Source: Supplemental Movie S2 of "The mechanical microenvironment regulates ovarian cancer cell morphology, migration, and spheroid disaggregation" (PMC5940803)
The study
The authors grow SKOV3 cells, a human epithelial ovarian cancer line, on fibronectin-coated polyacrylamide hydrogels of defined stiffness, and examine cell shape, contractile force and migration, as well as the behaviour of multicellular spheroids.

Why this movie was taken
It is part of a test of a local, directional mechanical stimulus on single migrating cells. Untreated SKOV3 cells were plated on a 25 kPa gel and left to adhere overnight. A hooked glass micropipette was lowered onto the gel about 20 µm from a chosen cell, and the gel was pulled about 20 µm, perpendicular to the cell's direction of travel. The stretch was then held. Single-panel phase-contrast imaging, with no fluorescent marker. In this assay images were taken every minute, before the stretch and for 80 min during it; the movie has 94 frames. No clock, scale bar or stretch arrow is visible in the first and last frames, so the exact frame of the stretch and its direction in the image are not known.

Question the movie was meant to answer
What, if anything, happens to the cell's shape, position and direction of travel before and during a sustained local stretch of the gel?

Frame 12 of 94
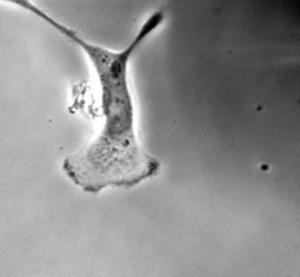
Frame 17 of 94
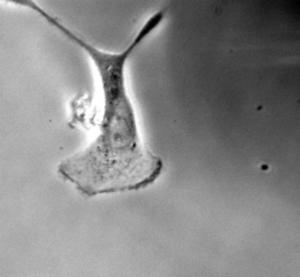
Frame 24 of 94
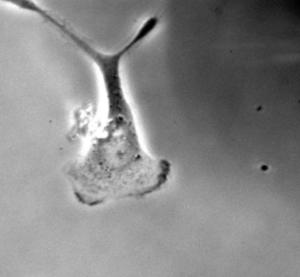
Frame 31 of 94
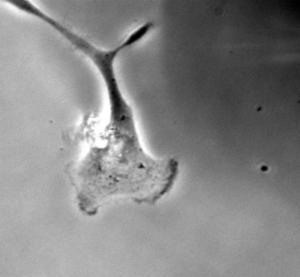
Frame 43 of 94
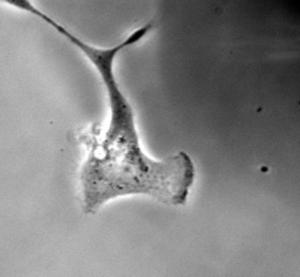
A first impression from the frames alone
Debris contact coincides with loss of the far corner, giving a rival cause for the turn. Seen: the debris sits on the side away from the pull. Its bright knob presses into the margin at about frames 20-31, just as the far corner stops and draws inward (about 19-24). The knob then rounds into a ring-like body beside the nucleus as the forward lobe dies (34-46). Inference: early uptake, or crowding by the clump, could use or block actin and membrane on that side, so the cell would turn away from debris rather than toward stretch. In this one cell the two explanations predict the same direction.

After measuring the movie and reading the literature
Debris was aboard before the cell turned
In one stretched cancer cell, a clump of debris moved in beside the nucleus just as the far corner of the cell faded, but the clump was already attached and travelling with the cell before the stretch, so it is a possible helper rather than the likely main cause of the turn.

This cell is the paper's example of turning toward stretch, and it carries debris on the side it turns away from. The first reader asked whether the debris caused the turn. No available movie tests that: there is no unstretched cell with debris, no debris on the pulled side and no clean stretched cell of the same line. What follows is timing in 1 of 1 cell.

The timing overlap is real. The gel is pulled right between frames 11 and 12. Bright material enters the window beside the nucleus from about frame 20 and levels off by about 28, while the far rim falls steeply between 22 and 26. This counts against the view that debris merely rode along.

Other measurements count against debris as the main cause. Contact is not new at frame 20: the clump touches the cell in frame 1 and is carried with it, 11 px over frames 1-11, while the nearby gel moves 1 px. With the clump attached, the far corner grows outward before the pull, and again for several frames after it. The rim is partly dimmer by frame 17, before entry. The forward-left lobe beside it keeps advancing to about frame 32, so that side is not generally blocked. The pull-side edge shows no break when the knob enters, although its rate is higher afterwards, 1.21 against 0.86 px per frame.

One clean cell, S3 from the SKOV3.ip1 line, also turns toward the pipette. Its front was already shifting right before the pull, and its far-edge timing depends on threshold, so it shows that debris is not needed for a turn but gives no delay to compare. In S2 both corners were also widening before the pull, with no proven speed-up after it. Chance is therefore not excluded for either cell; the case for stretch rests on the paper's groups, selected as responding cells.

The clump is plain in Fig. 6B from -10 min, but the passages read do not mention it. The nearest opened work on engulfment and polarity has macrophages moving toward the target, not away.

My reading: stretch-biased competition between two corners with debris as passenger, about 50%; debris as helper 20%; chance 20%; debris as main cause 10%. Whether the knob is inside the cell is likely but untested. Clean stretched SKOV3 cells and beads placed on the pulled side would decide.

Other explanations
Shares are exclusive and, with the 50% above, total 100%.

1. Stretch plus debris help, 20%. For: steep rim loss (22-26) coincides with entry (20-28). Against: earlier dimming at 17; neighbouring lobe spared to about 32. My earlier claim that S2 lost its corner faster than S3 is withdrawn: in S3 the front-left edge recedes slowly and depends on threshold (32 to 41 px at frames 26-30 to 36-40 at one threshold, 36 to 42 at another), so no delay can be compared.

2. One corner wins by chance, or by a lean present before the pull, 20%. For: both corners widening before; no proven speed-up; S3 front leaning right beforehand. Against: unstretched controls held direction, 8 in Fig. 6D and 7 in Fig. 11I.

3. Debris as main cause, by uptake or crowding (first reader), 10%. For: side and timing. Against: old contact with corner growth, spared lobe, 1 of 1 clean sister-line cell turns.

Separate question, uptake or overlap in projection: uptake about 65%, since a bright body stays by the nucleus while the outside clump vanishes; phase contrast cannot decide.

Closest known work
Nearest for the debris idea, opened in passages: PMC13117700. J774 macrophages move TOWARD an opsonised needle and suppress extension on the opposite side. Same: engulfment coupled to polarity. Differs: phagocyte, opsonised target, and the direction is opposite to turning away.
Nearest for the turn: PMC5940803 (source, opened): same cell and turn; debris not discussed.
PMC5691206 (opened, passages): sarcoma cells in spreading aggregates take up microparticles. Same: non-professional uptake during migration. Differs: no single-cell turn.
PMC10739161 (opened, opening passages): durotactic polarity in fibroblasts crossing a stiffness boundary. Differs: static boundary, no debris.
PMC4900667, PMC8637444, PMC3954768: abstracts only. PMC1300912 is not in the open collection.
Left as new: only the timing of debris entry and far-corner loss in one published example cell; no mechanism.

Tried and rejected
Whole-cell segmentation included halo and debris. First left-edge tracker locked on a gel speck; replaced. Threshold centroid of the knob merged with the saturated halo; replaced by a window measure. The fixed rim window was confounded by the gel shift; repeated with a gel-following window, which removed the apparent drop at frame 12 and left the one at 17. That repeat also showed the steep fall coincides with entry, which weakens my earlier order-of-events argument. S2-versus-S3 delay comparison withdrawn. S3 registration gave 0-1 px, so its stretch time rests on frame differences (frames 26-28) and the pipette appearing. Searches returned no direct match.

